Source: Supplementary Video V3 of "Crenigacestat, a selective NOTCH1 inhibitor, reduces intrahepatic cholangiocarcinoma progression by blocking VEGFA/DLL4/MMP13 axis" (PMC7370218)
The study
The authors treat human bile duct cancer cell lines and mice carrying a patient-derived tumour with LY3039478 (Crenigacestat), a γ-secretase inhibitor that prevents release of the active NOTCH1 fragment. They also test the drug, and the matrix-degrading enzyme MMP13, on cultured endothelial cells.

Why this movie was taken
It is one of four movies of an in vitro angiogenesis assay. Human umbilical vein endothelial cells (HUVECs, 14,000 per well) were seeded in Matrigel and at the same time given DMSO (control), LY3039478, recombinant MMP13 (50 ng/ml), or LY3039478 plus MMP13. The caption does not say which condition this is; by the order in the methods the third would be MMP13 alone, but this is unsure. Single panel, bright field, no fluorescent marker, 4x magnification, 37 °C and 5% CO2. The methods give 10 h of time lapse; the results text mentions 18 h of treatment. Frame interval not stated; no clock or scale bar visible in the frames seen.

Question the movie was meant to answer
How do the endothelial cells arrange themselves over time under this treatment?

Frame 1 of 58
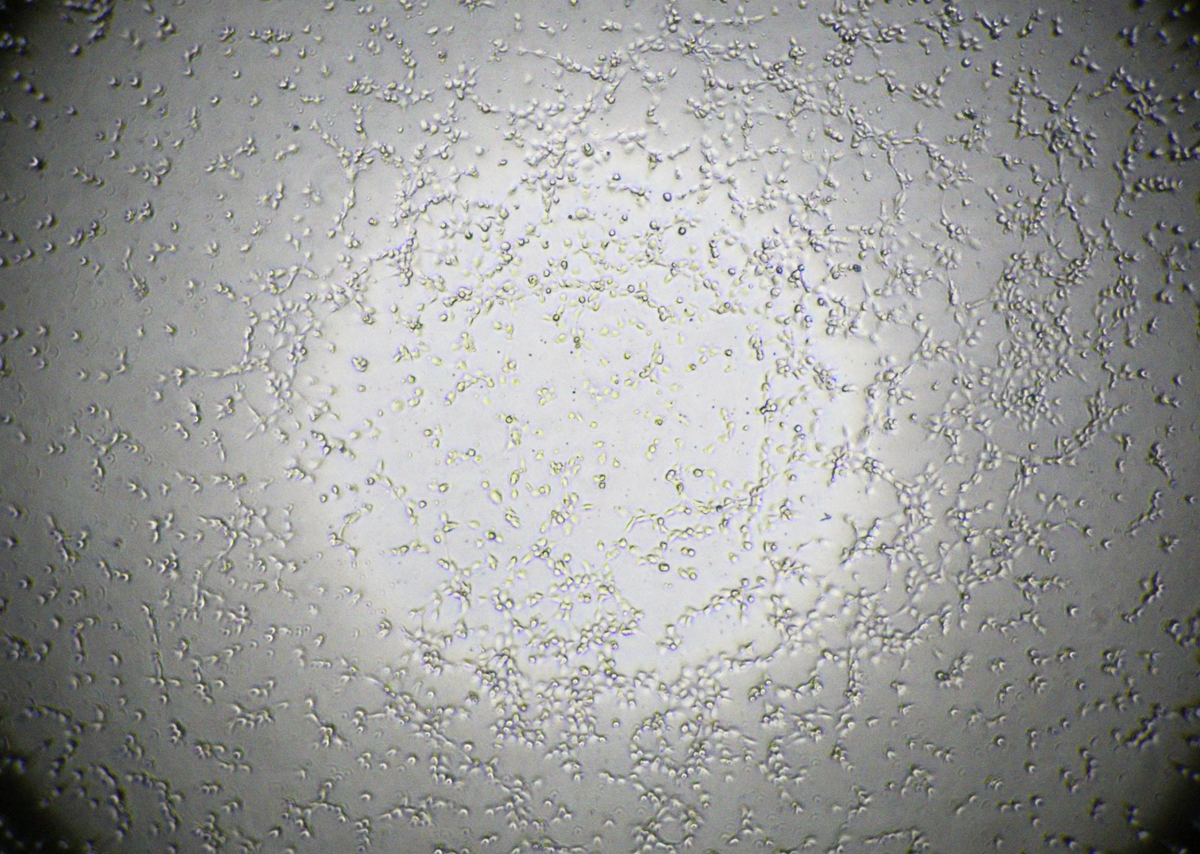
These are endothelial cells from umbilical vein, the lining cells of blood vessels, placed in Matrigel, a gel rich in laminin and collagen IV. In such gels, HUVECs normally grip the matrix through integrins, pull on it with actomyosin, elongate along the strained gel towards neighbours and join through VE-cadherin contacts, turning scattered cells into cords around open meshes within hours. Notch signalling between neighbours tempers sprouting, and matrix proteases such as MMP13 can loosen the gel or free bound growth factors. The experiment asks whether γ-secretase inhibition, added MMP13 or both alter this self-assembly; which treatment this well received is uncertain.

The cells are already past simple settling. Many are still single and rounded, especially in the middle of the well and its outer left part, but others have become spindle-shaped, extended thin processes and joined into short chains and small clusters. These links are most advanced in the crowded belt around the centre, where a few chains begin to outline incomplete meshes, probably because closer neighbours find each other sooner. The uneven density probably reflects seeding or a curved gel surface rather than treatment. No continuous network exists yet, and bright field alone cannot show lumens, Notch activity or proteolysis.

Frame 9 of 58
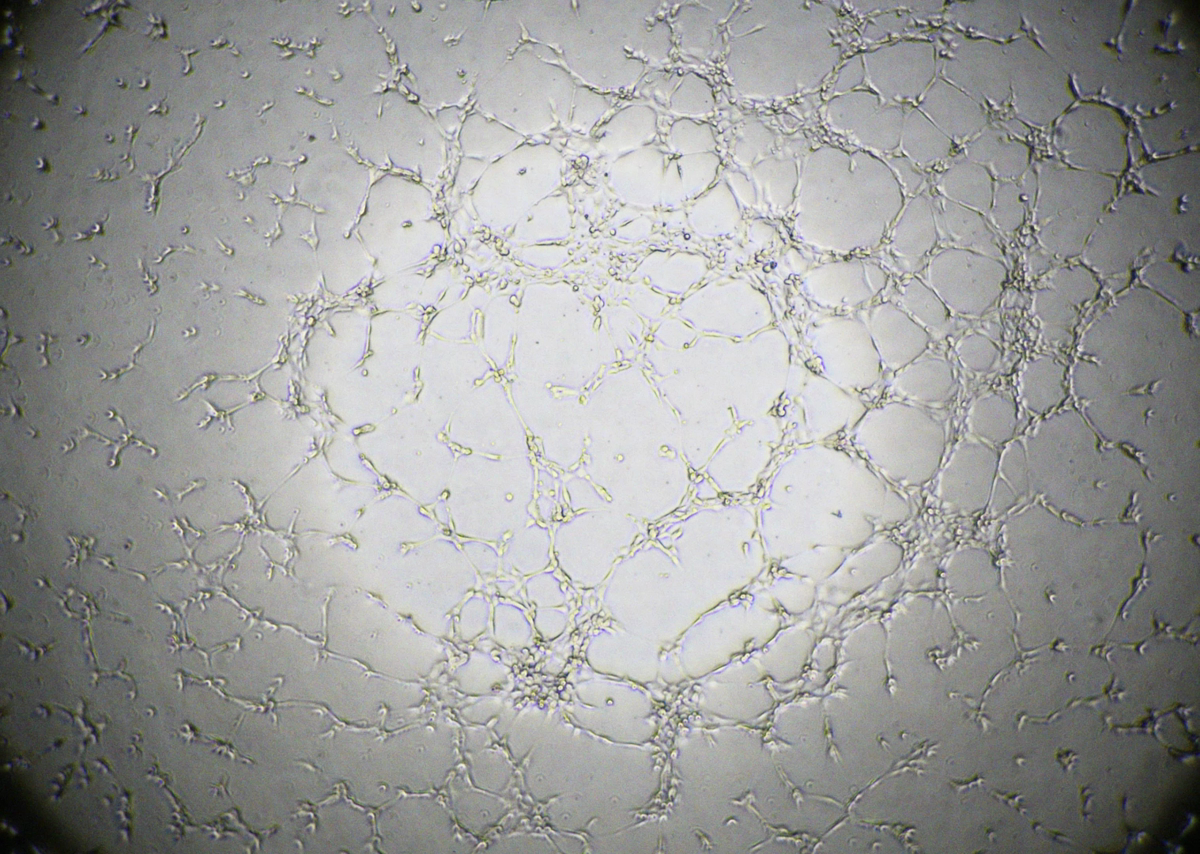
The endothelial cells have gone from short chains to a largely connected network by gathering existing cells rather than making new ones. In the crowded belt they first elongate and link up. They then vacate the spaces between links, leaving rounded, nearly cell-free meshes bordered by straightening cords, earliest on the denser right side and later above the centre. Taut cords meeting at multicellular nodes fit actomyosin pulling through the gel and cell-cell junctions, though attraction by secreted factors such as VEGF could also draw cells together.

In the sparse middle, scattered round cells have merged into branched chains, some now joined to the belt, while others end freely. The outer left cells have also elongated but remain isolated groups, supporting the earlier idea that neighbour distance limits linking. If the 58 frames span 10 to 18 h, this took roughly 1.5 to 2.5 h, too fast for proliferation to explain it. Whatever the treatment, it does not block assembly; whether it speeds it needs the control.

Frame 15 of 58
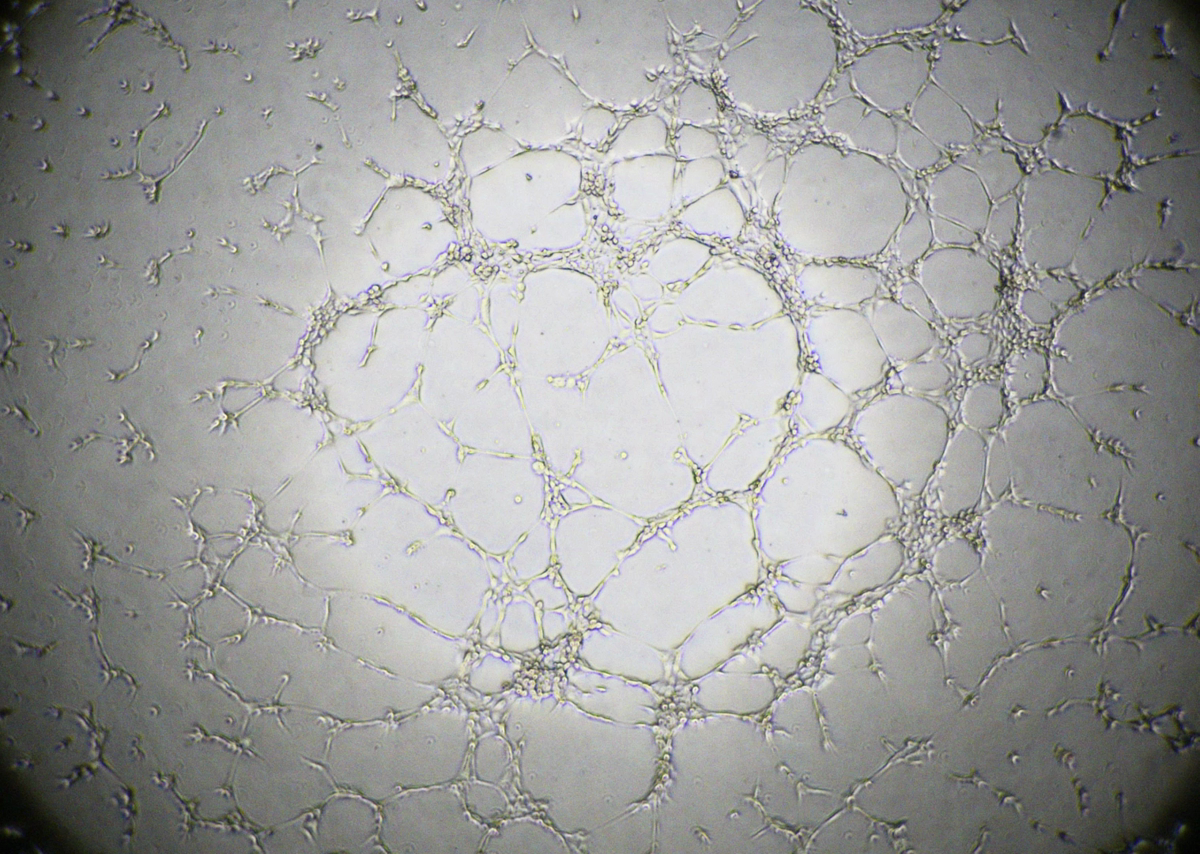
The endothelial network is now consolidating more than spreading: cells in the crowded belt pack into fewer, thicker cords, and a few new links close the remaining gaps. Above the centre, the loose band of cells gathers into a compact cord with dense nodes, while the meshes above it become smoother and clearer. A similarly diffuse band on the lower right also narrows. This fits cells sliding together along shared contacts under actomyosin tension, probably held by VE-cadherin, with the gel pulled along.

In the sparse middle, an elongated cell connects to the upper belt, so its chain now spans to the lower clusters. A lower side branch reaches the neighbouring cord and closes another mesh, and a branch from the left cord touches an interior fragment through one fine thread. Other branches still end freely with little advance, and the outermost left groups stay mostly isolated, supporting the distance limit. The network shows no general breakup yet, so under this treatment tension and adhesion still hold. Thickening alone does not show lumen formation.

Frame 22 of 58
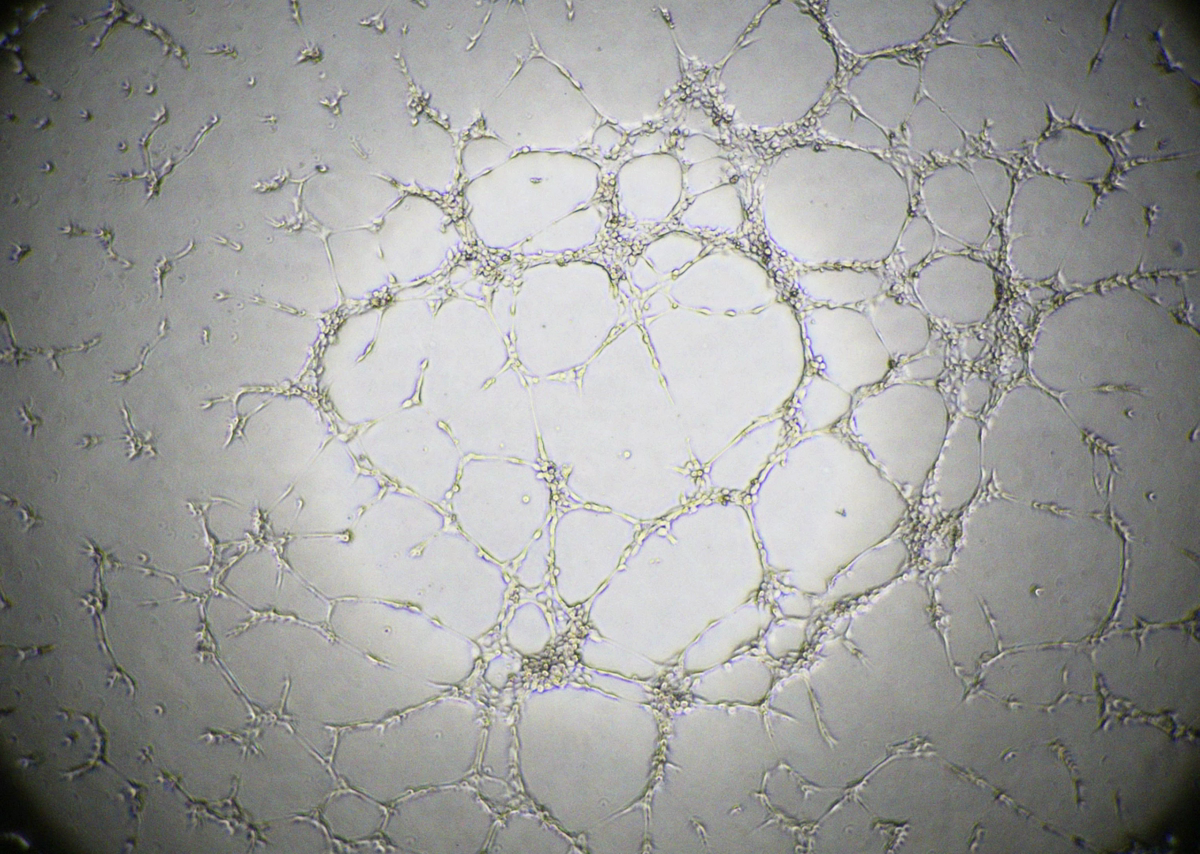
The endothelial network is still adding links in its sparse interior while tension remodels the crowded belt. Three branches that ended freely inside the large central space have found partners: one turned down to the lower-left cord, one bridged to the right-hand cord, and one touches the chain hanging from the upper belt, so far only through a thread that comes and goes. Stalled branches can therefore still complete a link once a partner lies within reach, probably by protrusion and pulling through the gel.

On the right, one mesh becomes larger and rounder as the cells beside it pack into a thick band and small neighbouring gaps narrow. This unequal outcome fits tension concentrating in the stronger cords. The lower cluster also compacts.

Thin contacts are already being lost. A strand hanging from the upper belt had sent a fine process almost to a cell cluster below it, and both now draw back. The thread from the left cord's branch to the interior fragment fades out. Toward the lower left, a thin cord no longer reaches the lower cluster. These losses probably reflect tension exceeding adhesion. In the interior gains and losses are about even, and neither identifies the treatment.

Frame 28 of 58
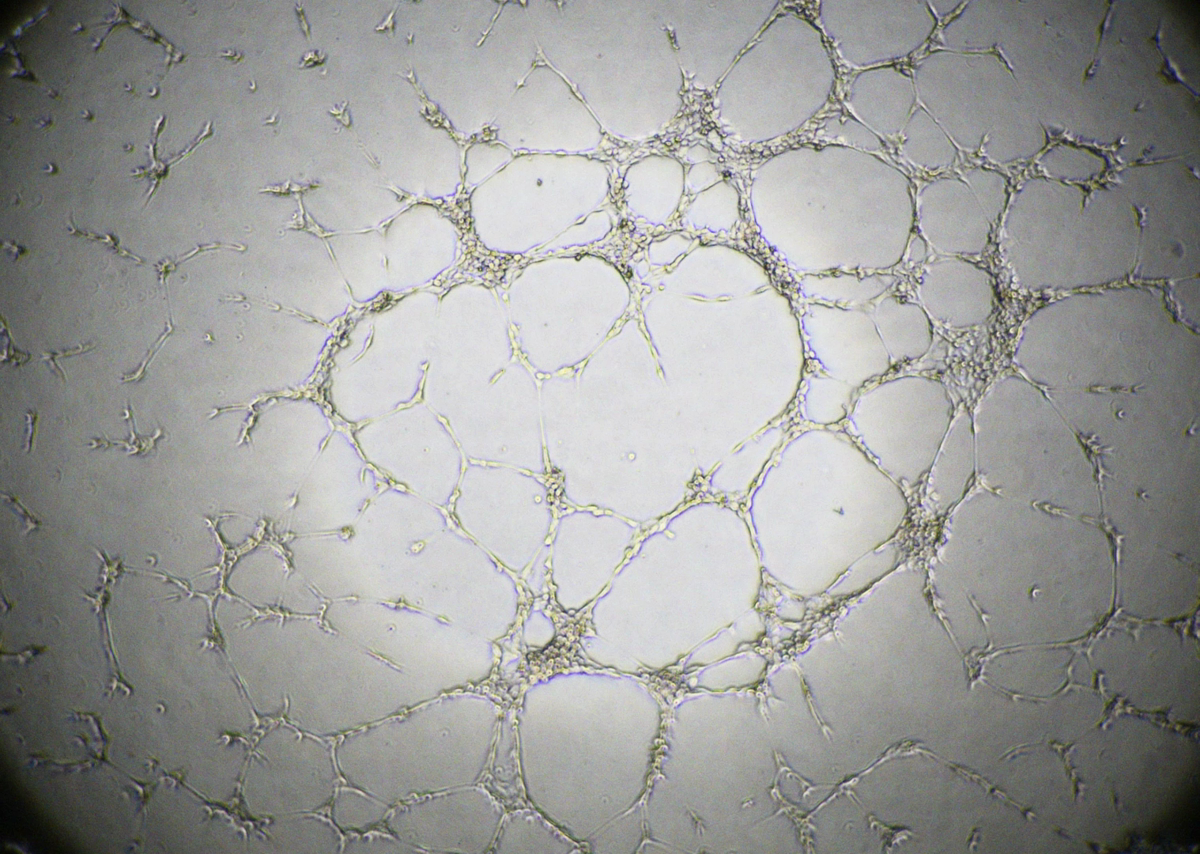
The endothelial network has shifted from gaining links to coarsening: cells gather into nodes while weaker links fail. On the right, the loose band packs into a dense cluster as small gaps fill, while the path below it toward the lower-right node thins to narrow strands. Cells have probably been drawn along their contacts into the cluster by actomyosin tension. A small mesh to the upper right shrinks into a thick-walled ring, and the lower cluster's small opening narrows, so the smallest meshes are closing by contraction.

Thin cords are giving way. The strand that bridged to the right-hand cord keeps that attachment but breaks from the node at its other end, so this link was transient. A longer chain, strung since the early frames between the strands under the upper belt and the right-hand cord, stretches into separate spindle cells joined by threads. Toward the lower left, the cord that had lost the lower cluster now parts at its other end too, leaving an isolated fragment, and a second cord above it opens a gap on its outer side.

Two gains remain: the left cord's branch rejoins the interior chain, and the branch that had only touched the hanging chain is now firmly joined to it. Local breaks fit tension exceeding adhesion or gel grip; weakened matrix is possible, but bright field cannot tell, nor assign this to treatment.

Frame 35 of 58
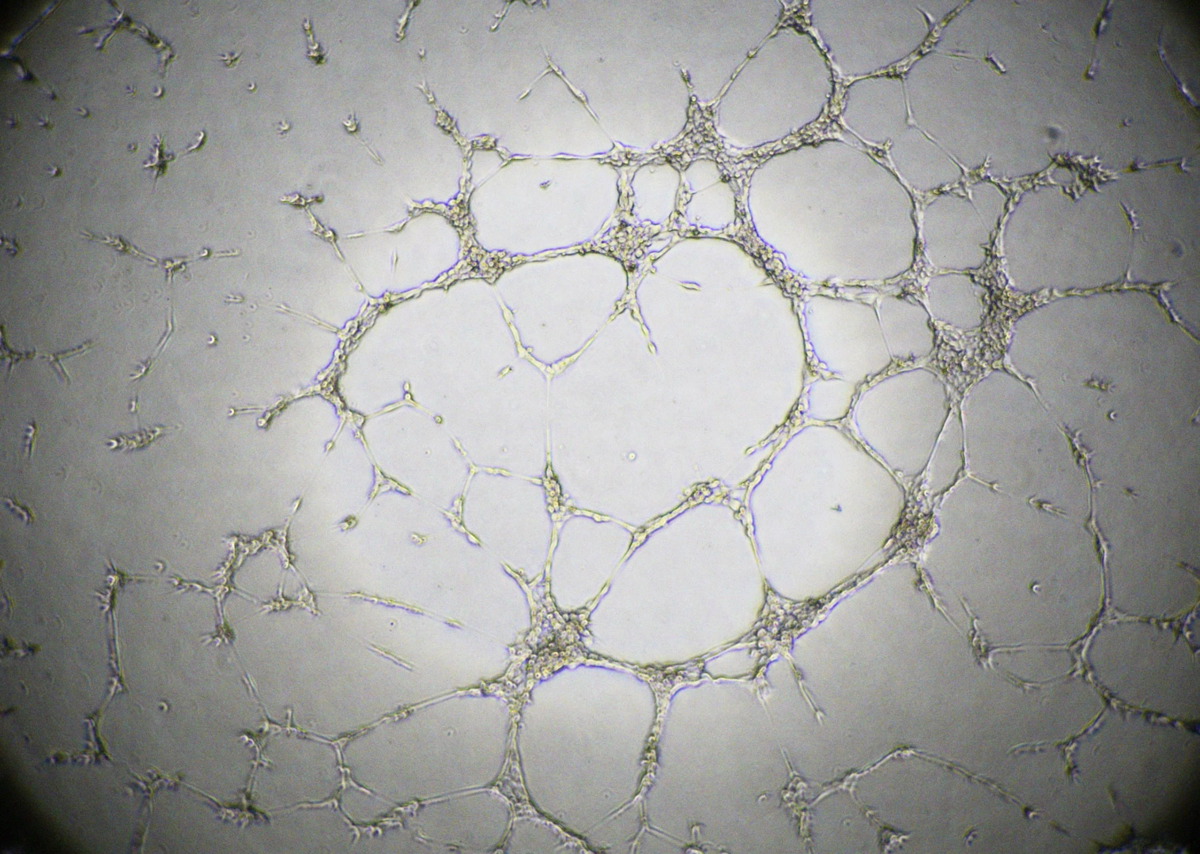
The endothelial network keeps coarsening, and breakage now clearly outpaces linking. Cells pull smaller meshes shut and pack into their walls: the upper-right ring shrinks to a clump with only a small hole left, the lower cluster's opening almost fills, and the loose lower-right band becomes a dense node. Two parallel strands below the lower cluster also merge into one cord. This fits continued actomyosin contraction drawing connected cells together.

Thin interior links pay the cost. The left cord's branch separates again from the interior chain, so the gain noted at frame 28 was transient, and the left cord's own path to the lower cluster is drawn out to a barely visible thread. The central space therefore opens on its lower-left side. The strand that had bridged to the right-hand cord, already cut at its far end, shortens towards that cord, as expected when a tensed link fails. The long chain that was stretching between the upper strands and the same cord comes apart: its end cell draws into the cord, and one spindle cell is left hanging on faint threads.

Thick cords still hold, probably because more cells share the load. Untreated microvascular endothelial cells on Matrigel also lose meshes in this way, by merging and by closure of the smaller ones (PMC12074657), so the losses alone do not reveal a drug or MMP13 effect.

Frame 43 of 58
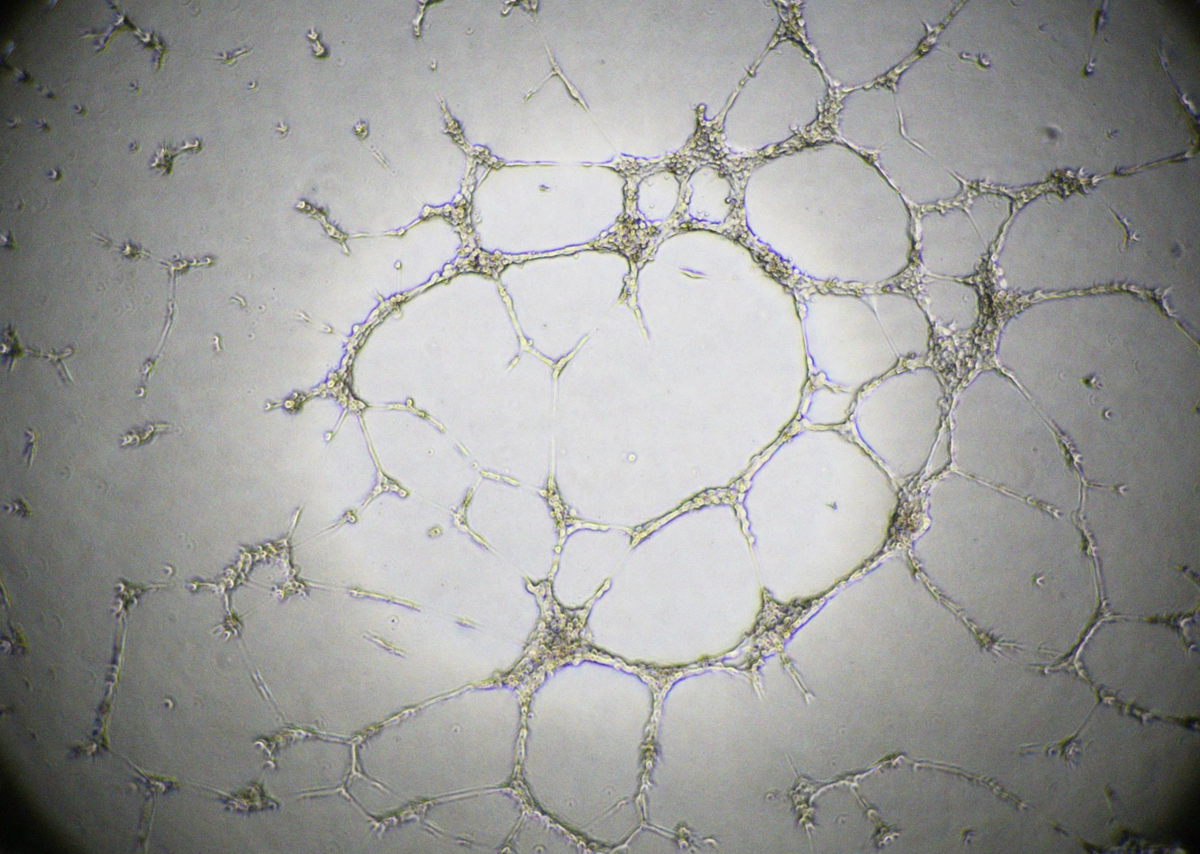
The endothelial network keeps trading thin links for thick cords, so it holds fewer, larger meshes with a sturdier frame. Cells under tension give way where few share the load. The interior chain's right limb is drawn out about midway to a barely visible thread below the upper belt, while its left limb holds. The two struts enclosing the meshes above the lower cords thin to threads, and several outer links fail. Even part of the frame is affected: the cord bounding the central space on its right, several cells wide at frame 35, thins along its upper stretch to a single bare strand, probably as its cells move towards the nodes at either end.

Elsewhere, neighbouring cords zip together. The detached strand beside the right-hand cord is absorbed early, paired strands right of the central space become one, and those below the dense right cluster begin to merge. Growing cell-cell contact under actomyosin tension probably drives this. There is also one gain: a spur of the left cord sends a fine process to the lower-left clump and touches it. The left cord's cells otherwise line up towards the interior fragments with only faint threads between them.

The major cords remain unbroken, so this is selective pruning rather than collapse. Matrix weakening by MMP13 could contribute, but tension alone could suffice.

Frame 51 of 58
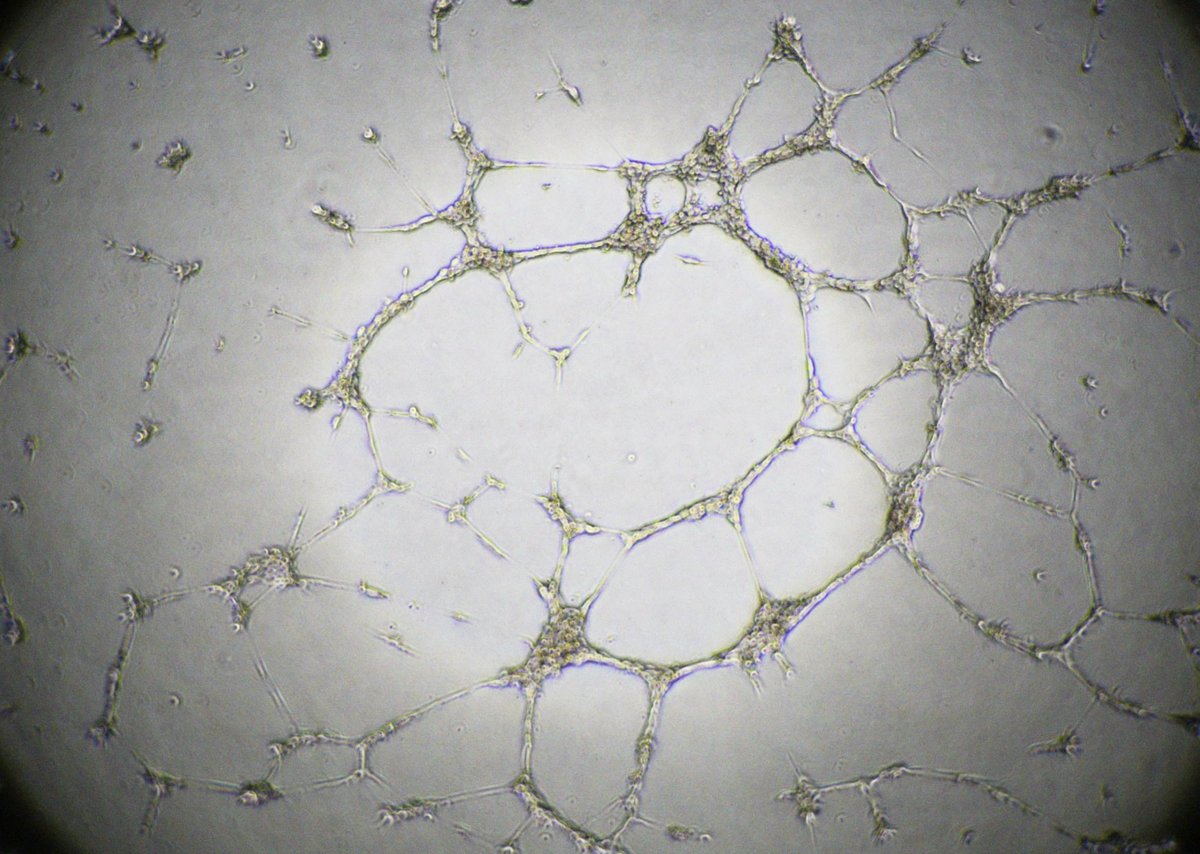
The endothelial network is doing more than pruning: cells strengthen links around the edge while tension opens its middle. The thin vertical strand between the chain hanging from the upper belt and the lower cluster parts, leaving short stubs facing each other across the central space. It probably had too few cells to share the load. The upper row of interior fragments also loosens from the lower cluster.

Meanwhile, the lower path from the left cord through the interior fragments to the lower cluster firms up as its cells elongate along it, although its first gap is still crossed only by a fine thread. The fine process from the left cord to the lower-left clump fills with cells and becomes a true strand. At lower right, two free ends reach the neighbouring outer cord. The thin struts above the lower cords now look continuous, so frame 43's pruning was partly reversible. Protrusions that find a tensed partner probably make these repairs.

The lower-left clump and small meshes keep contracting, while several isolated outer groups round up, as expected of cells without a partner to pull against. The cells can still extend and adhere under this treatment, but this does not show which treatment it is.

